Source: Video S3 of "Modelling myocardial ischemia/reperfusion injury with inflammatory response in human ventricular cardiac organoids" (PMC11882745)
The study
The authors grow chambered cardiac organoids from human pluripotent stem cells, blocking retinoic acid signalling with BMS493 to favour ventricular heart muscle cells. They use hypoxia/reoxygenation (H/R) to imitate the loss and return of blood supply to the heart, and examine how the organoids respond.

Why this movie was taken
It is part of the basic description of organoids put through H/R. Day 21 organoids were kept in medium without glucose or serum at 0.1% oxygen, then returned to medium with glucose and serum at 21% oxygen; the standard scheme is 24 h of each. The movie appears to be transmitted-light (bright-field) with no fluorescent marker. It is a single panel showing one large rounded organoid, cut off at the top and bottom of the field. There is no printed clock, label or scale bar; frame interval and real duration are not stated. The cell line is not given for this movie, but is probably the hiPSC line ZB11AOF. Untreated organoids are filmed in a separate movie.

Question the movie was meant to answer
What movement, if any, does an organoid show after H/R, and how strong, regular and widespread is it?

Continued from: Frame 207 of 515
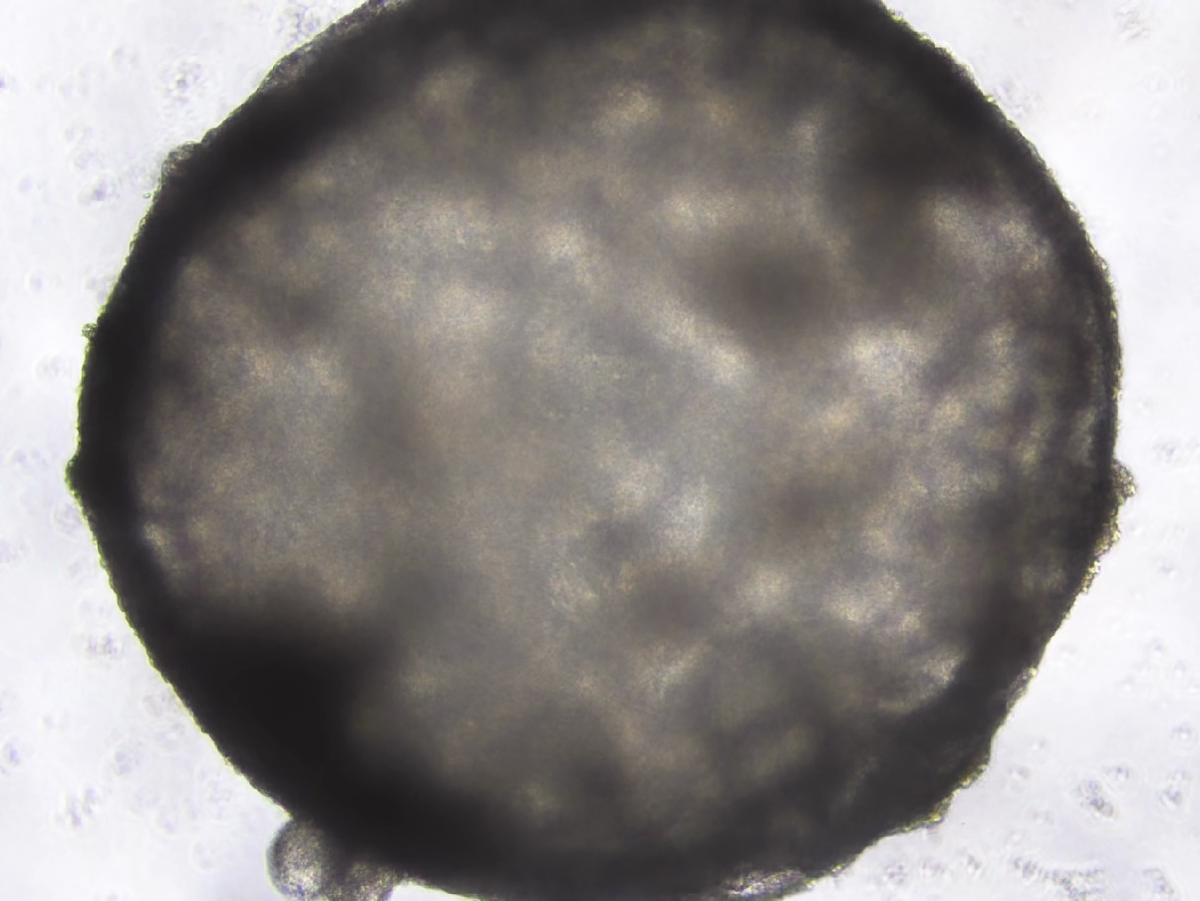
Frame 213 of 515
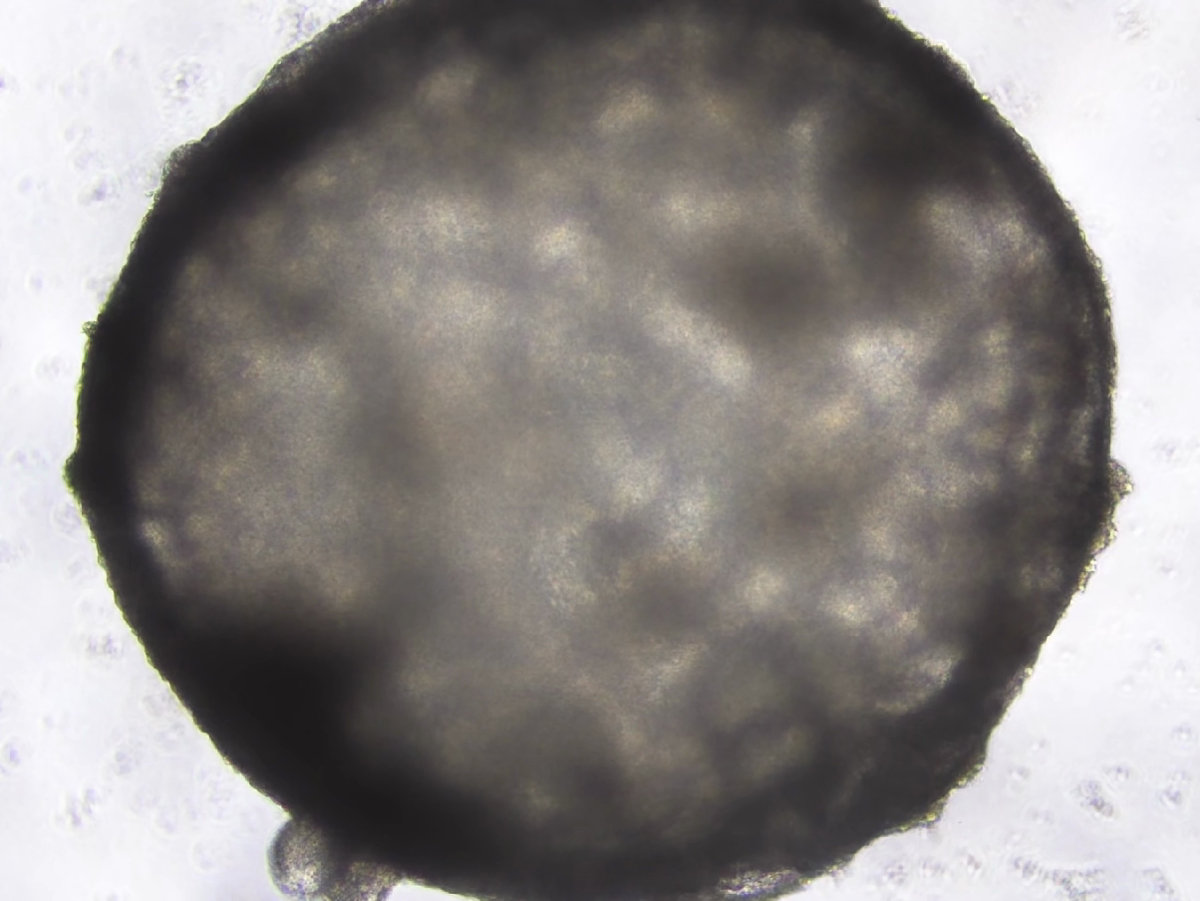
The second contraction is approaching its peak. The wall opposite the dense mass covers another two fifths of its inward travel in these six frames, slowing as it goes, and is now at about nine tenths of the full stroke. Tissue beside the dense mass moves even further, towards the dense side, so it is recruited later than the lower flank but shifts more.

The dense-side margin yields outward by roughly a third as much as the opposite wall moves in, so part of the movement is a shift of the whole organoid. The width still narrows clearly, however, and the bud stays displaced towards the lower flank, so the lower wall remains shortened. Real contraction therefore accounts for much of what is seen.

Cross-bridges are probably still forming, but fewer are added as calcium nears its peak and the stretched matrix resists. If this is one repeatable beat, the wall should now turn and move back out after a delay like the first; a lasting inward position would instead suggest contracture.

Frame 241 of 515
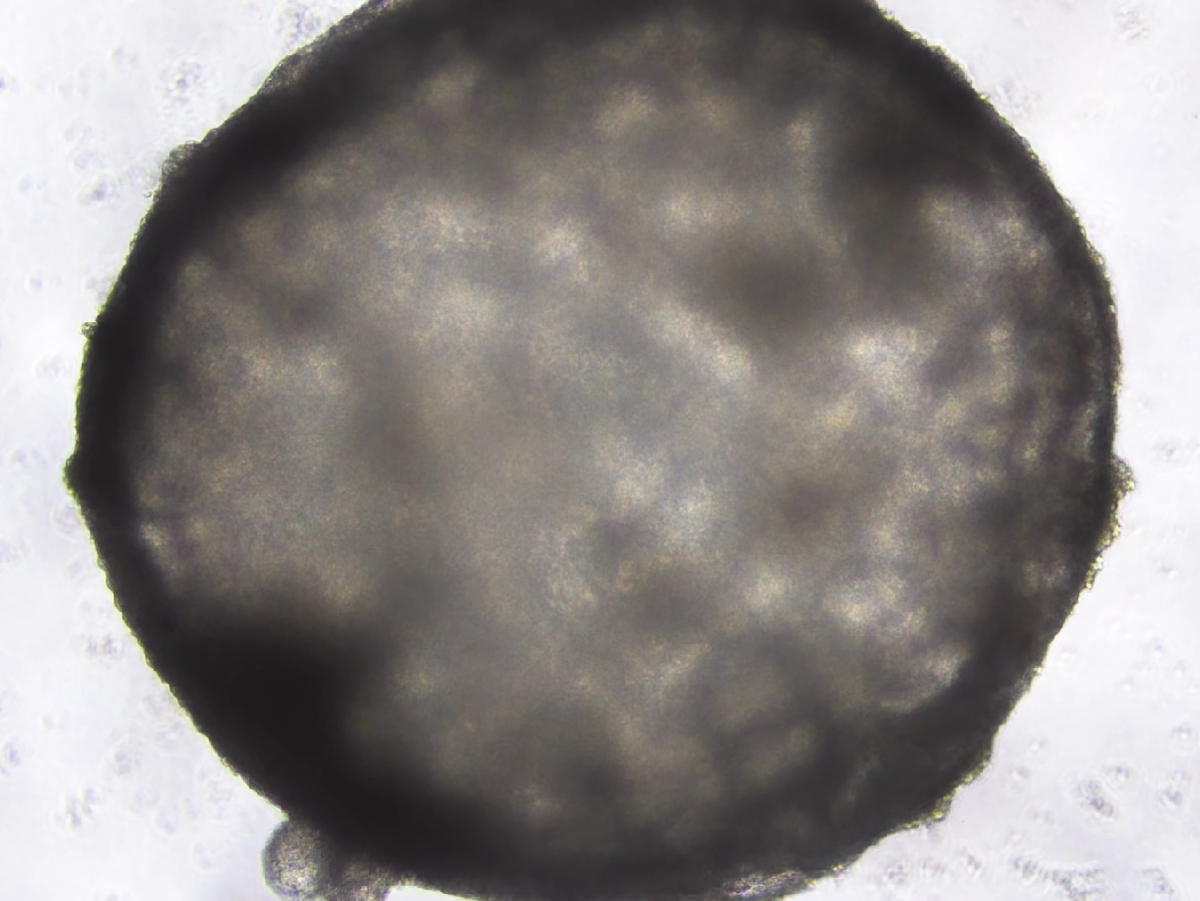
The organoid's muscle passes the peak of its second contraction and is relaxing. The wall opposite the dense mass creeps in a little further to a rounded turning point, then moves outward over roughly the last nine frames; by the end it has recovered a little under half of its travel. The bud and the lower wall are back at rest before that wall has returned far, the same order as in the first beat.

This is the return that a single beat predicts. From half-way in to half-way out, the wall stays inward for about 35 frames in both beats, which argues against lasting contracture or settling. The width starts to recover first, while the dense-side margin is still edging outward, so the long inward stay of one wall partly reflects a shift of the whole organoid.

Relaxation runs at about half the speed of contraction, as expected when calcium must be pumped away before cross-bridges detach. Two matching cycles suggest weak but organised activity surviving H/R; regularity needs a third.

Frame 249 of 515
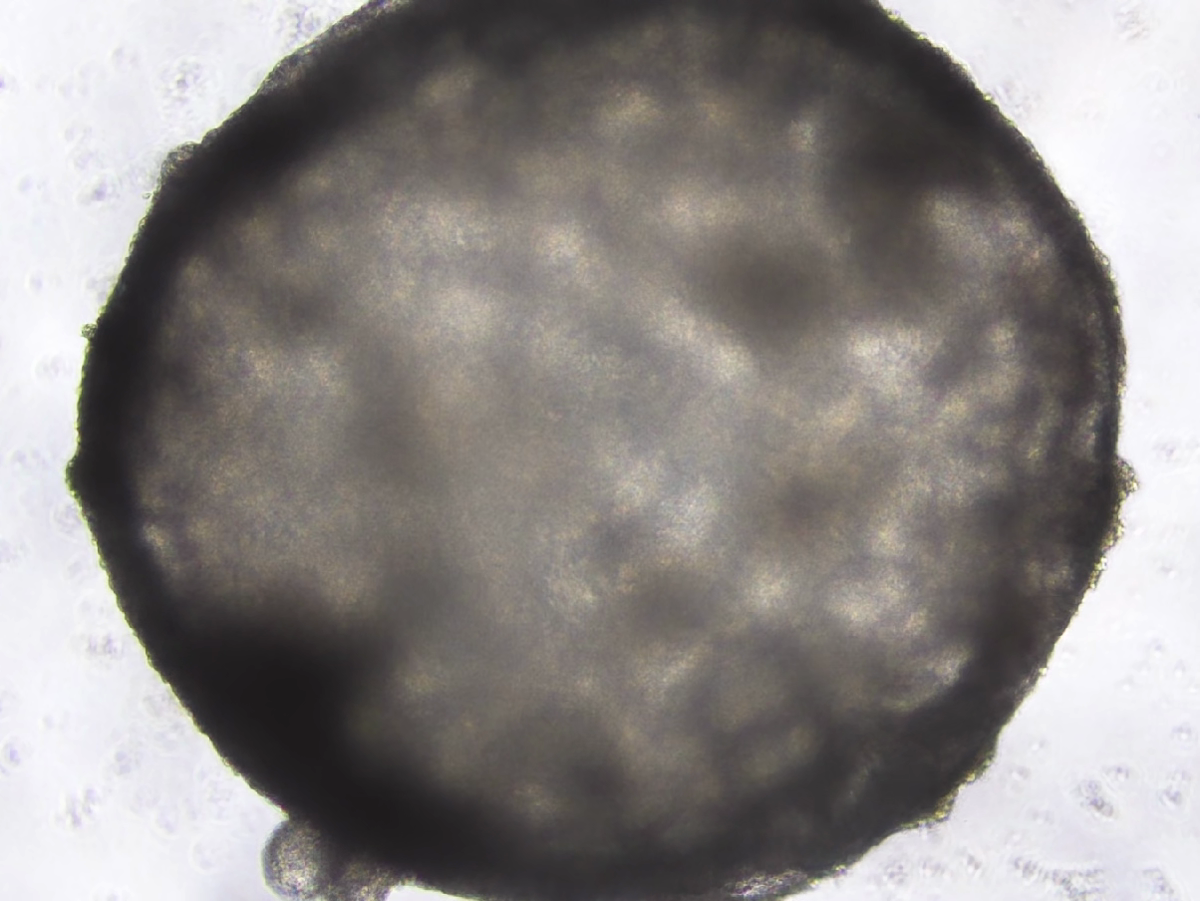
The organoid's muscle is still relaxing. The wall opposite the dense mass moves steadily outward, slows, and by the end has recovered about three quarters of its travel; it has not yet stopped. Calcium is probably falling towards its resting level as SERCA and sodium-calcium exchange clear it, so the remaining cross-bridges detach and the wall recoils.

The dense-side margin moves back inward by about half as much, while the bud is already still. So roughly half of this outward shift is real widening, and half is the organoid sliding back as a whole.

The onset, peak and return now all repeat, so the same mechanical sequence recurs. Both the inward and the outward shifts of the two cycles lie about 176 frames apart, which suggests a single spontaneous pacemaker-like source. If it is regular, the wall should rest now and draw inward again around frame 380; an earlier shift would point to irregular beats.

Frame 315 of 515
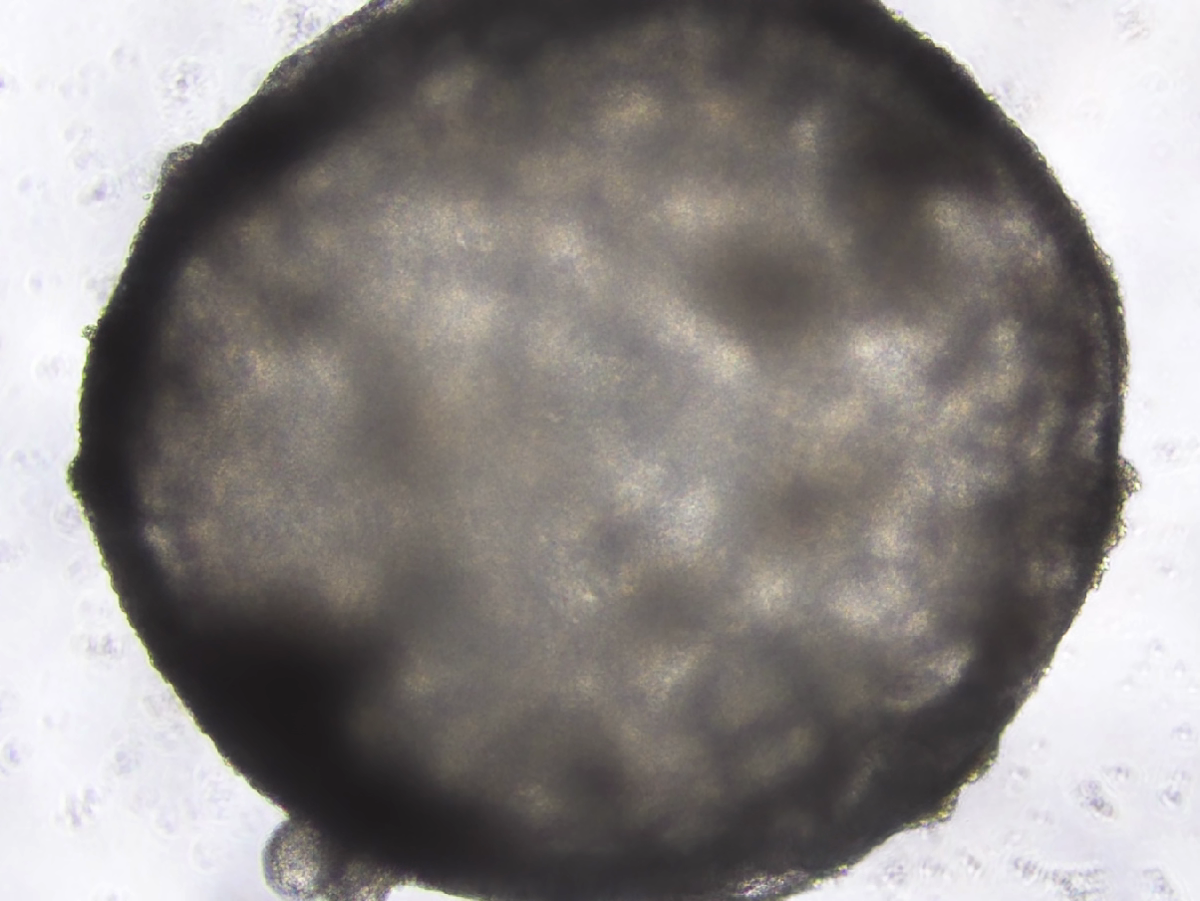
The organoid's muscle is now in its resting phase, with no new beat under way. The wall opposite the dense mass and its attached cluster drift outward by the last quarter of their travel, slowing through the first half of the interval, then hold still. The dense-side margin drifts inward at the same time and the bud stays in place.

Because the two margins move the same way, the width has almost recovered and this tail is mostly the organoid settling back as a whole, rather than slow calcium removal or recoil of the wall.

The same settling and long quiet period followed the first beat, so the prediction of rest at this stage holds so far. The quiet wall argues against closely paired beats, and its return to the earlier resting position argues against a contracture building up between cycles. Underneath, pacemaking cells are probably depolarising slowly towards threshold while the sarcoplasmic reticulum stays loaded with calcium, though bright-field shows neither. Regularity is still untested: it depends on whether the wall draws inward again around frame 380.

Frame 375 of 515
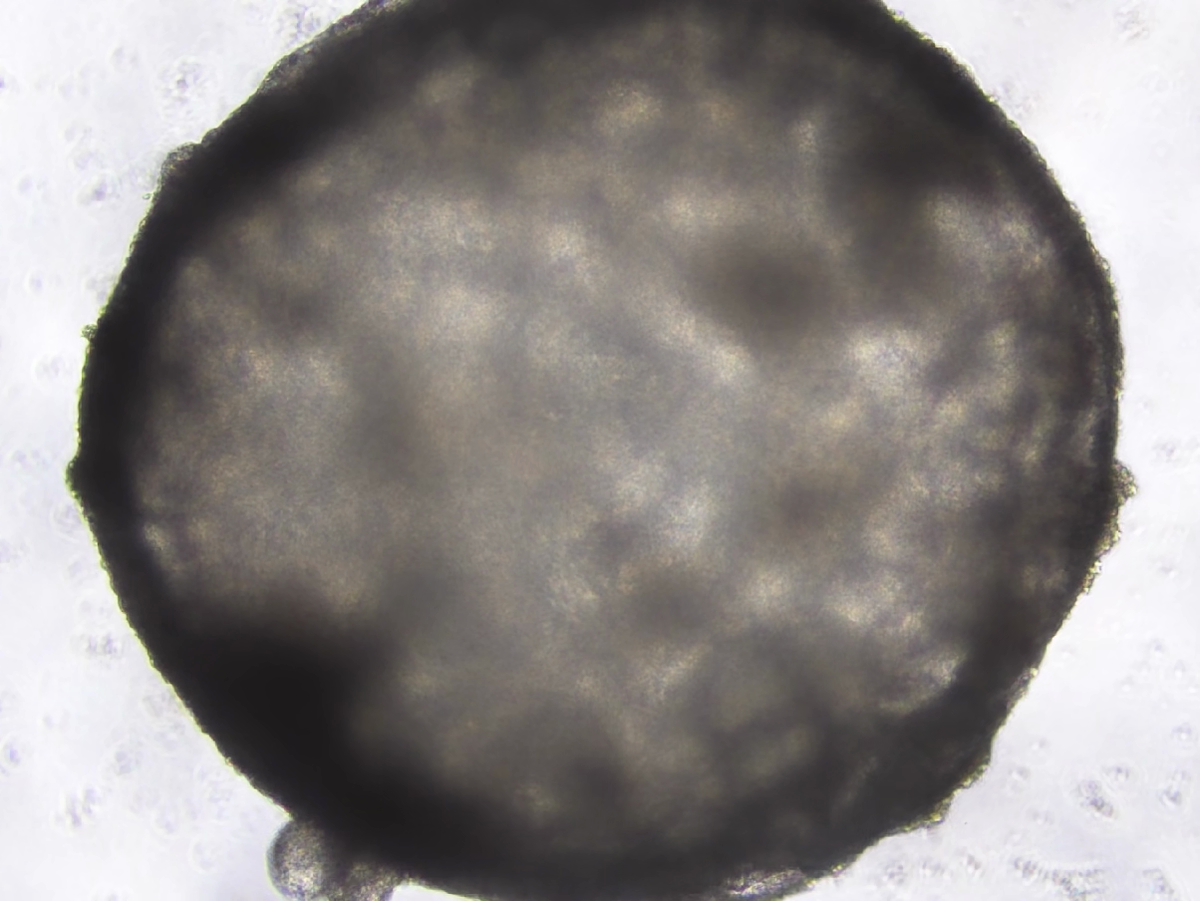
The organoid's muscle has begun a third contraction close to when it was predicted, so sparse but fairly regular beating after H/R is now the best reading. The wall rests until about frame 371. The lower flank then leads, and the wall opposite the dense mass and the mottled tissue inside follow within one to three frames. The bud shifts towards the lower flank, the dense-side margin moves slightly outward and debris stays put, repeating the two earlier onsets.

The three onsets are separated by about 176 and then 169 frames, which fits one dominant pacemaking source, with cells depolarising to threshold and spreading the action potential through gap junctions. Competing sources or a drifting organoid would be less likely to keep this timing. The same region leading each time also suggests a stable activation site or fixed differences in wall strength.

The distance between bud and lower flank has already shrunk by about 2%, so this part of the wall is truly shortening. Outward yielding on the dense side still leaves some whole-organoid shift or tilt in the movement.

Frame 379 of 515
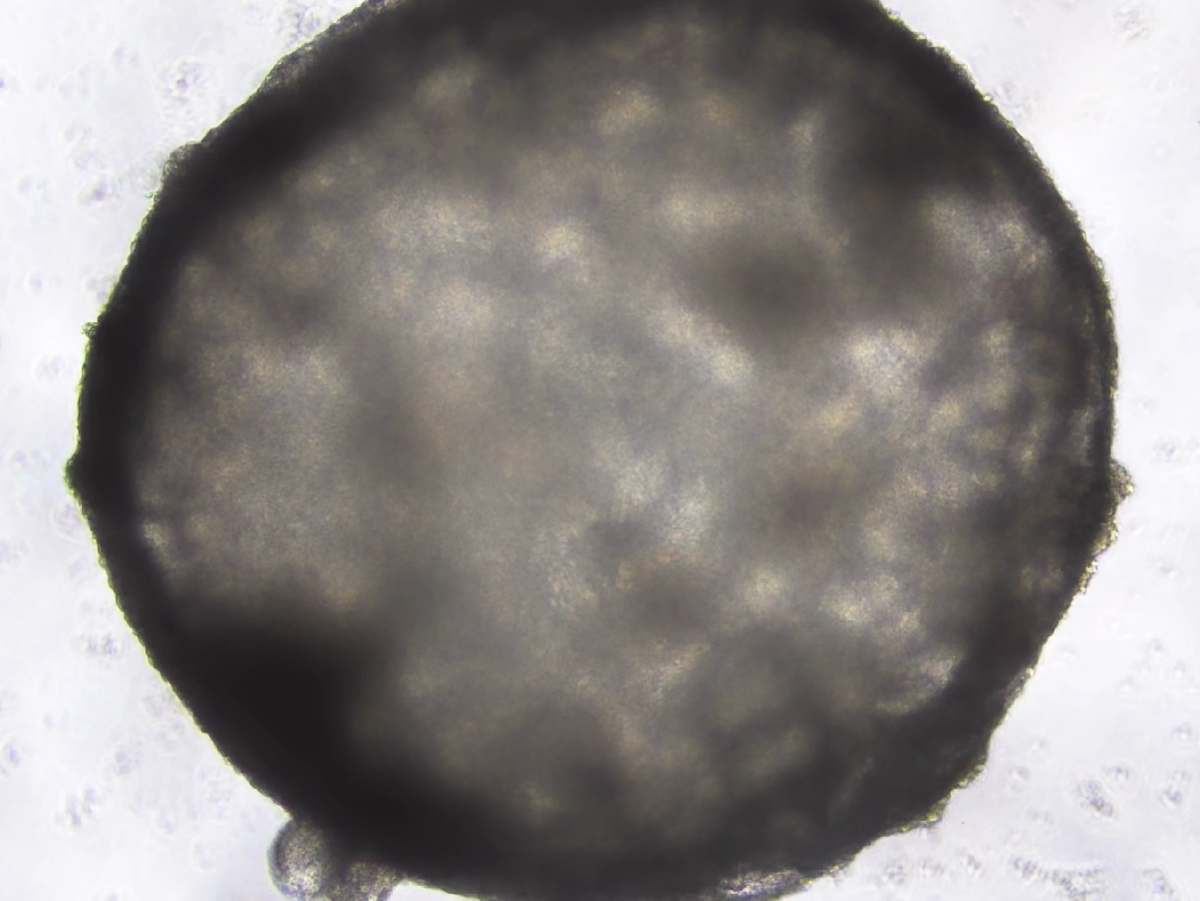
The third contraction is in full progress. The wall opposite the dense mass covers about another third of its inward travel, most in its upper part, which again trails and catches up with the lower flank; the attached cell cluster follows by a little less. The dense-side margin yields outward only slightly and the bud stays displaced towards the lower flank, so the visible width narrows, as it did at this stage of the second beat.

The mottled tissue just inside the moving wall shifts with it and the middle of the organoid moves little, yet tissue beside the dense mass is drawn strongly towards the dense side. The shortening is therefore not confined to one wall. Patches at unknown depths may lie in the near or far wall, so the exact path of the pull stays uncertain, and a small tilt could contribute. Calcium is probably still high enough to keep cross-bridges cycling.

No recoil has begun. If this beat matches the earlier two, the wall should turn and move outward around frames 405–410; a clearly different delay would weaken the idea of one repeatable cycle.

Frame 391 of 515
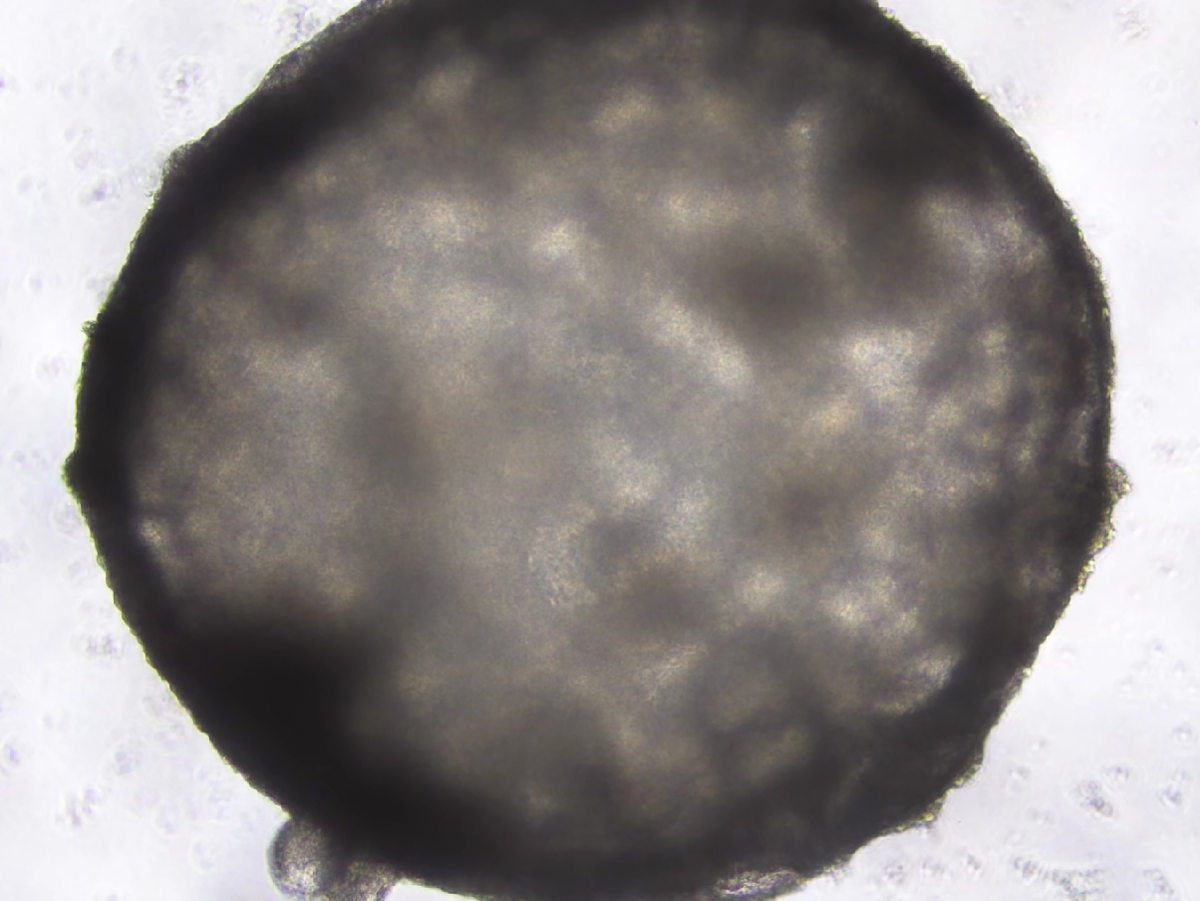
The third contraction reaches its peak. The wall opposite the dense mass covers its last quarter of inward travel, slowing to a stop. The tissue beside the dense mass shifts more than that wall does over the same frames, so shortening is still developing there after the lower flank has nearly finished.

The dense-side margin edges outward meanwhile and the bud hardly moves. The width gains only a little further narrowing, so about half of this last wall movement is a shift of the whole organoid towards the dense side, probably because the force is uneven around the chamber.

The quick onset and rounded peak have now occurred three times, supporting one repeatable cycle. Calcium is probably still high enough to keep cross-bridges attached, though an outline at its turning point cannot show active tension. The outward return expected around frames 405–410 remains the test of relaxation.

